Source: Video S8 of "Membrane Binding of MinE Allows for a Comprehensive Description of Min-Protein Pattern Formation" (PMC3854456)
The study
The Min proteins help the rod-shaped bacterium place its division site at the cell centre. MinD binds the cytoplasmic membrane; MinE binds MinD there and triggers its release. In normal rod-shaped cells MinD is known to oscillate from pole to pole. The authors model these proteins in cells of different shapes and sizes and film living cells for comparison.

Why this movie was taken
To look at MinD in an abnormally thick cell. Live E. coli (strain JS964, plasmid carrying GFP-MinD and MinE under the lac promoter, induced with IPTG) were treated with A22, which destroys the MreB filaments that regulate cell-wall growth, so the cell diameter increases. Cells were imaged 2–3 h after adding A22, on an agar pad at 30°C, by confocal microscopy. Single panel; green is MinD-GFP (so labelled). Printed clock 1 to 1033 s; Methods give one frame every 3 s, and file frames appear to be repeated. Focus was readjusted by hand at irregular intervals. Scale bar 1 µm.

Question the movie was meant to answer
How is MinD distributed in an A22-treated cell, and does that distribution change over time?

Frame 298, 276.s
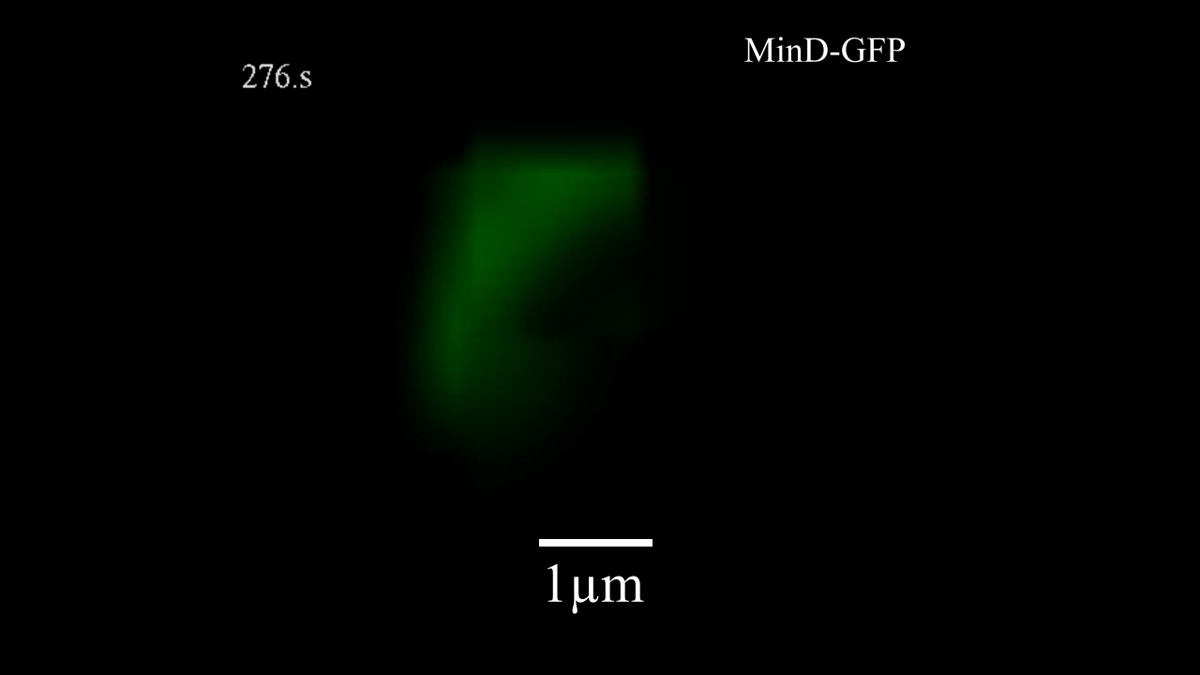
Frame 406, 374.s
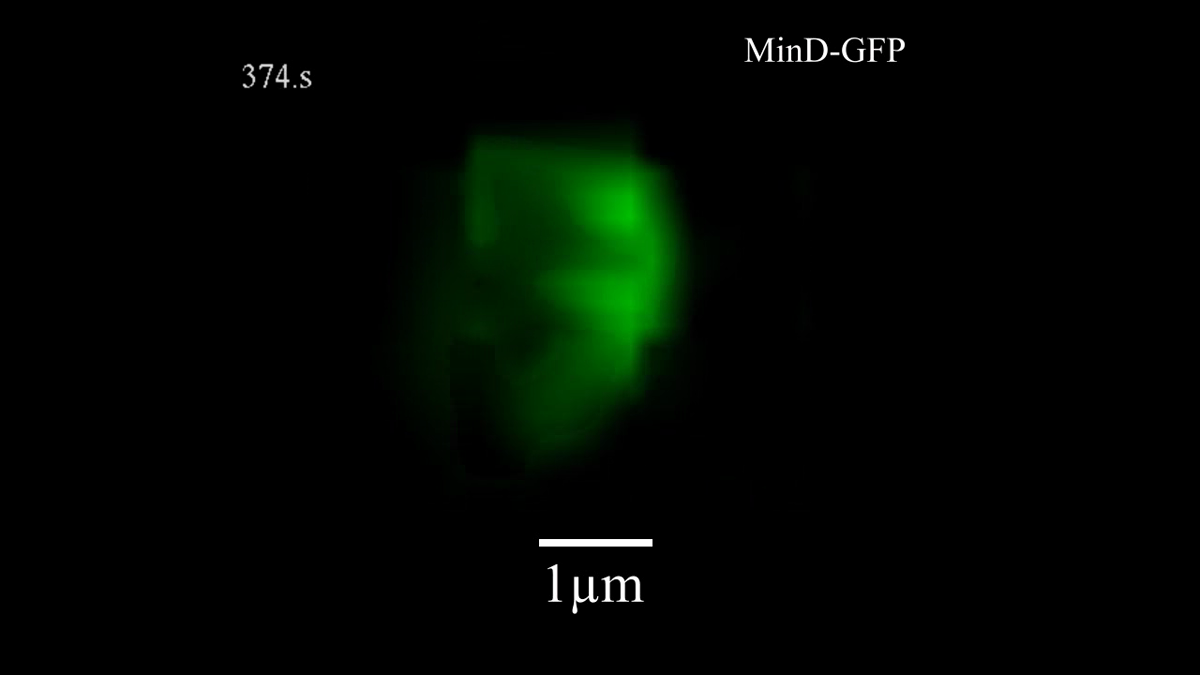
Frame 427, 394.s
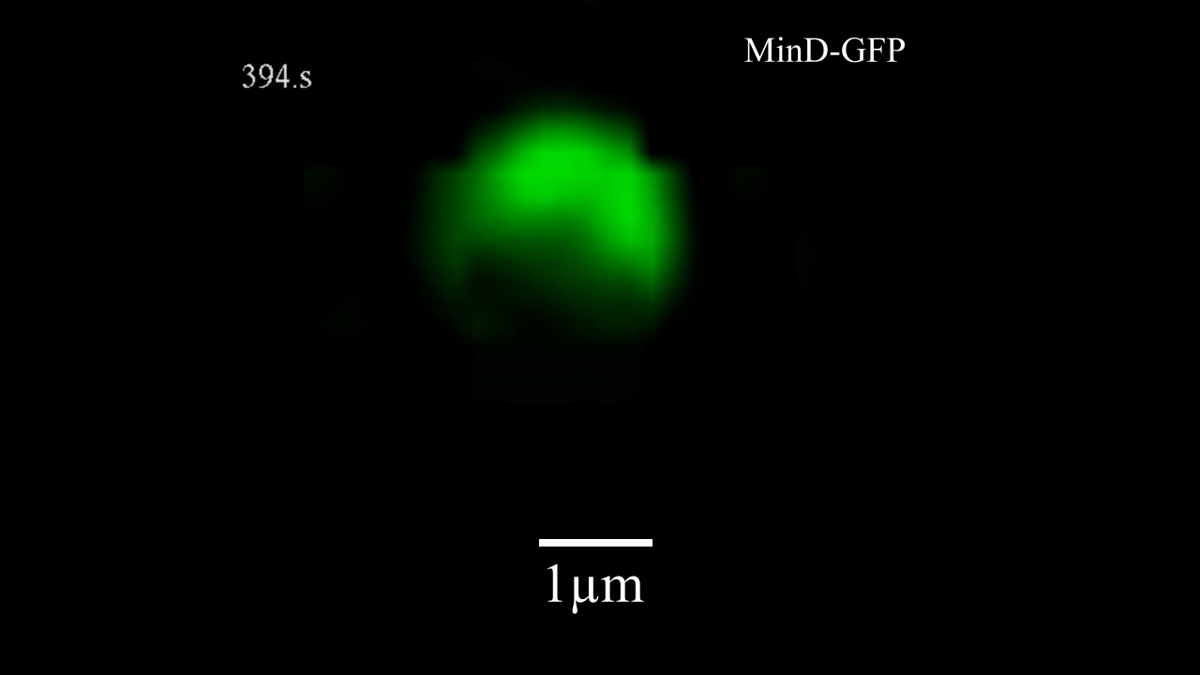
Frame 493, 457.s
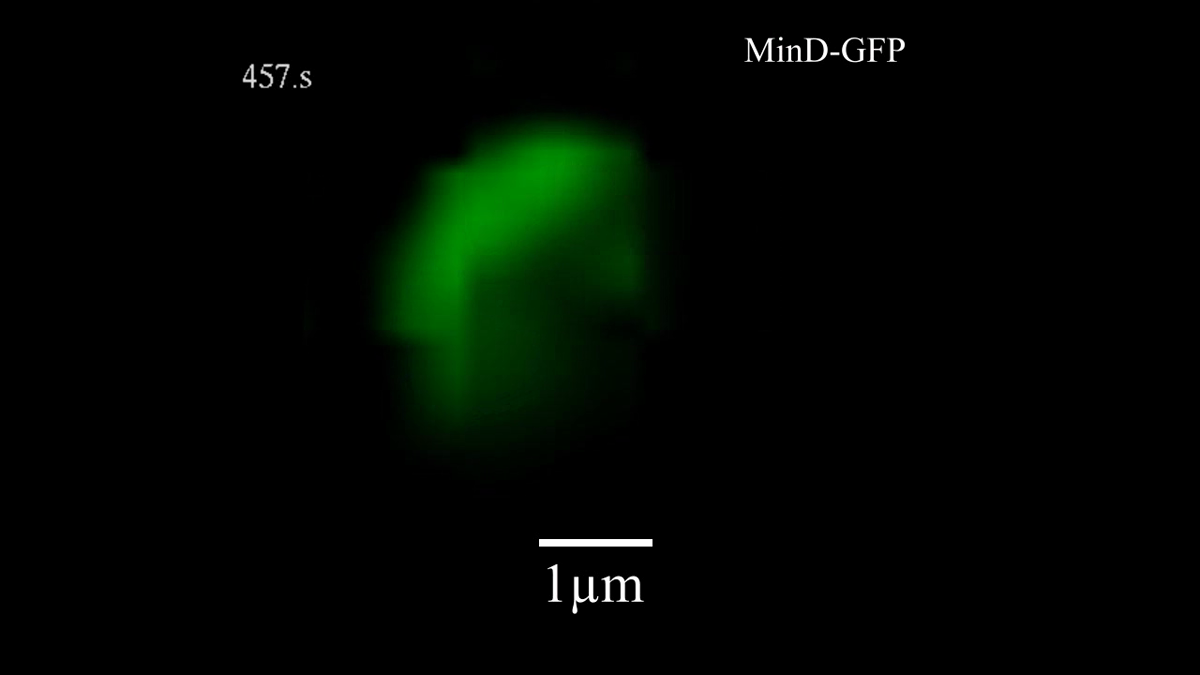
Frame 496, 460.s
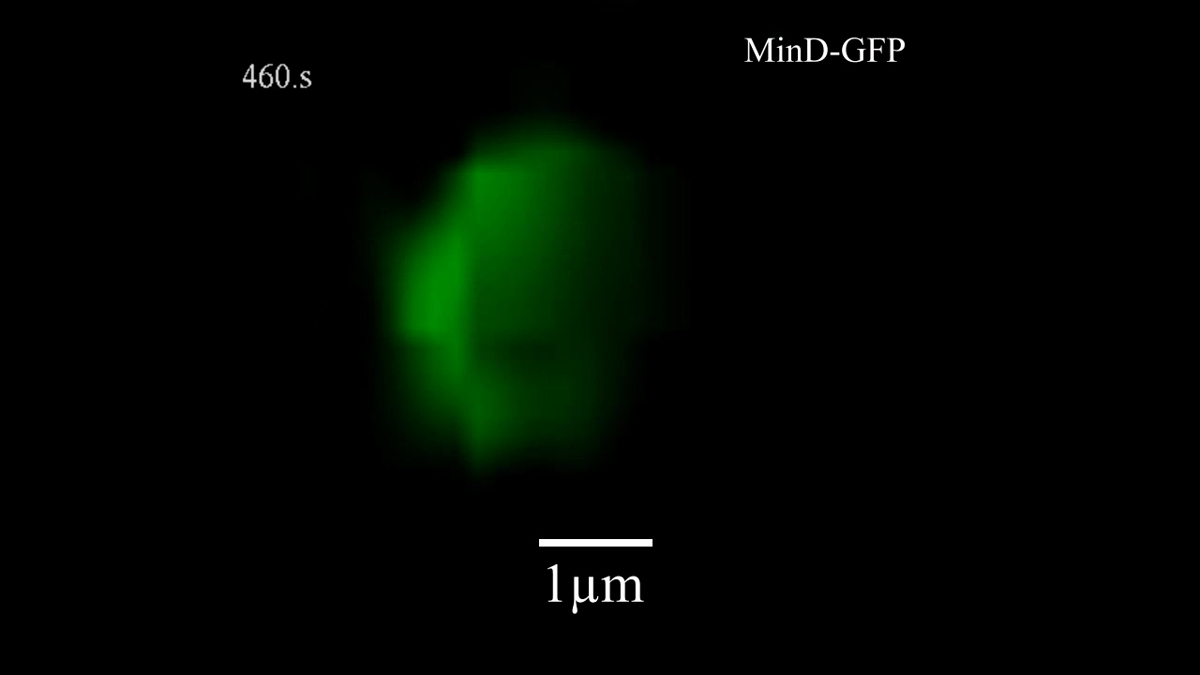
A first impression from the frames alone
One sense of travel is kept for about seven crossings, absent before and not kept after. Seen: from about 255 to 805 s MinD goes original end, favoured flank, opposite end, far flank, original end, repeatedly. Crossings near 275, 369, 458, 545 and 625 s are fairly clear, and those near 704 and 802 s are more dispersed. The 121-144 s return ran the other way, and the return near 906 s had no clear route. Known: spherical mutants can change oscillation direction. Inference: a rounded cell may support both end-to-end and circulating modes, with residual MinE on the trailing side biasing the next route until noise resets it. What stands out is a finite run of one-way circulation within otherwise end-to-end switching.

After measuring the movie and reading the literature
MinD patch circles one way, then stops
In one abnormally fat bacterium, a patch of the division-site protein MinD that had been going back and forth between the cell's ends circled the cell edge in one direction for seven crossings in a row, after an early reversal, and then lost a clear route.

The limits come first. This is one A22-treated cell in one focal plane, without MinE imaging. How often the behaviour occurs, its three-dimensional path and its cause cannot be tested here.

MinD normally jumps between the two ends of a rod-shaped bacterium. This thickened cell measures about 3.5 by 2.6 µm, and its MinD still rests mostly at one end or the other, but the way it travels changes. I unrolled the cell edge into a map of signal against angle. The first crossing, near 67 s, uses the left flank, and the return near 141 s goes back up it: a reversal. From 273 to 799 s, seven of the ten crossings follow one another in a single sense, about 1250° in all. This holds when brightness is discarded and the centre moved. The last of the seven is weak and the crossing near 904 s has no reliable direction. The observation is right.

Within the run the patch also slides while resting at an end, in the run's sense, in six of six stays, against none of four measured stays outside it. In all six it slides past its usual resting place, so it is not merely settling. The loop drawn by the signal's centre opens and later closes.

Several results weaken a claim of memory. All five exits from the top used the left flank; if that is fixed by the cell, three rights out of four returns is ordinary (P = 0.31). Before the run, early drift matched the next route in only one of three stays. The run did not clearly shorten the stays. Central signal is high at the end, hinting at travel out of the focal plane, but equally high at 273 s. Leftover MinE as the memory is untested, so the reader's interpretation is only partly supported.

The source paper says the spot's direction changes and describes a rotating patch with stochastically switching sense. Its noiseless model circulates one way; its noisy model reverses after about one turn. Figure 7A shows snapshots to 300 s, about where the run begins. The run is thus in the movie but not plotted. Circulation, direction changes and transitions between modes are known from round-cell models, sculpted cells, chambers and droplets. One early paper on round cells could not be opened.

Verdict: a real example of a known behaviour. What is left as new is a measured run of seven one-way crossings, with drift between them, in one cell.

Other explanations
1. Fixed cell asymmetry plus chance. FOR: 5 of 5 exits from the top used the left flank; returns were left, right, right, right, undetermined. If the left exit is built in, three or more rights of four has P = 0.31. Even with nine fair flips a run of seven or more has P = 0.03, chosen after the fact. AGAINST: run-sense drift in 6 of 6 run dwells at both ends, 0 of 4 outside (nominal Fisher P = 0.005, also post hoc, consecutive dwells not independent). About 0.3 that it accounts for the run's length; compatible with the main explanation. 
2. Plane of travel turning out of the focal plane. FOR: centre signal relative to flanks is 0.46-0.52 for 454-700 s, then 0.68 and 0.81. AGAINST: it is also high at 273 s (0.79), when the run starts and flank choice is strong, and 0.62 at 369 s, so there is no simple trend; early crossings are strongly left-sided. About 0.25 for the ending. 
3. Refocusing, bleaching, cell movement. FOR: low signal at 273 s, dip at 912 s close to the undetermined crossing. AGAINST: winding survives binarisation, normalisation and centre shifts; the run begins before the recovery at 365 s and spans the 704 s dip. About 0.05 for the run, 0.3 for the lost route at 904 s. 
4. Compression artefact. FOR: visible block edges. AGAINST: cannot order seven crossings and six drifts in one sense. About 0.03.

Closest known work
Nearest: PMC3854456, the source (opened): same cell, moving MinD patch and stochastic change of direction stated; left over are the measured seven-crossing run, the drift within dwells and the fading. 
PMC1484588, Fange and Elf 2006 (opened): noisy spherical cells change oscillation direction, MinD glides round the membrane, as they say Shih et al. saw in cells; no run in a living cell in the passages read. 
PMC4923923, Wu et al. 2016 (opened): living sculpted cells, several modes, rare transitions, persistence of axis rather than of circulation sense; cites rotational modes (Wu 2015) and circular patterns in round cells (Corbin 2002). 
PMC6667215, Kohyama et al. 2019 (opened): in droplets end-to-end oscillation settles into a travelling wave; in vitro, not ending. 
PMC5217063, Caspi and Dekker 2016 (opened): spiral rotations and oscillations in chambers; in vitro. 
PMC4601790 (opened): irregular maxima in flattened cells; no circulation sense found in the passages. 
PMC125965, Corbin et al. 2002: not available, so an earlier description is not excluded.

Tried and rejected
Run length as proof of memory: weak (P = 0.03 post hoc; P = 0.31 for the returns if the left exit is fixed). Drift as a general predictor of the next route: before the run, first-half drift agreed in 1 of 3 dwells (79-129 s, within error of zero), was near zero with opposite sign before 67 s and clearly opposite (+0.26 °/s) before 273 s; second halves agreed in 3 of 3, close to the crossing itself. Faster drift with shorter dwell: Spearman -0.57, P = 0.11, n = 9, not established; one outside dwell (67-141 s, 74 s) is shorter than all in the run, which last 77-99 s, so the run does not simply speed the cycle. Drift as mere settling to the middle of the end: rejected, 6 of 6 overshoot. Steady out-of-plane turning from centre signal: no simple trend, 273 s is as high as 904 s. Refocusing as trigger: timing does not match the start. Direction at 904 s: depends on the centre.

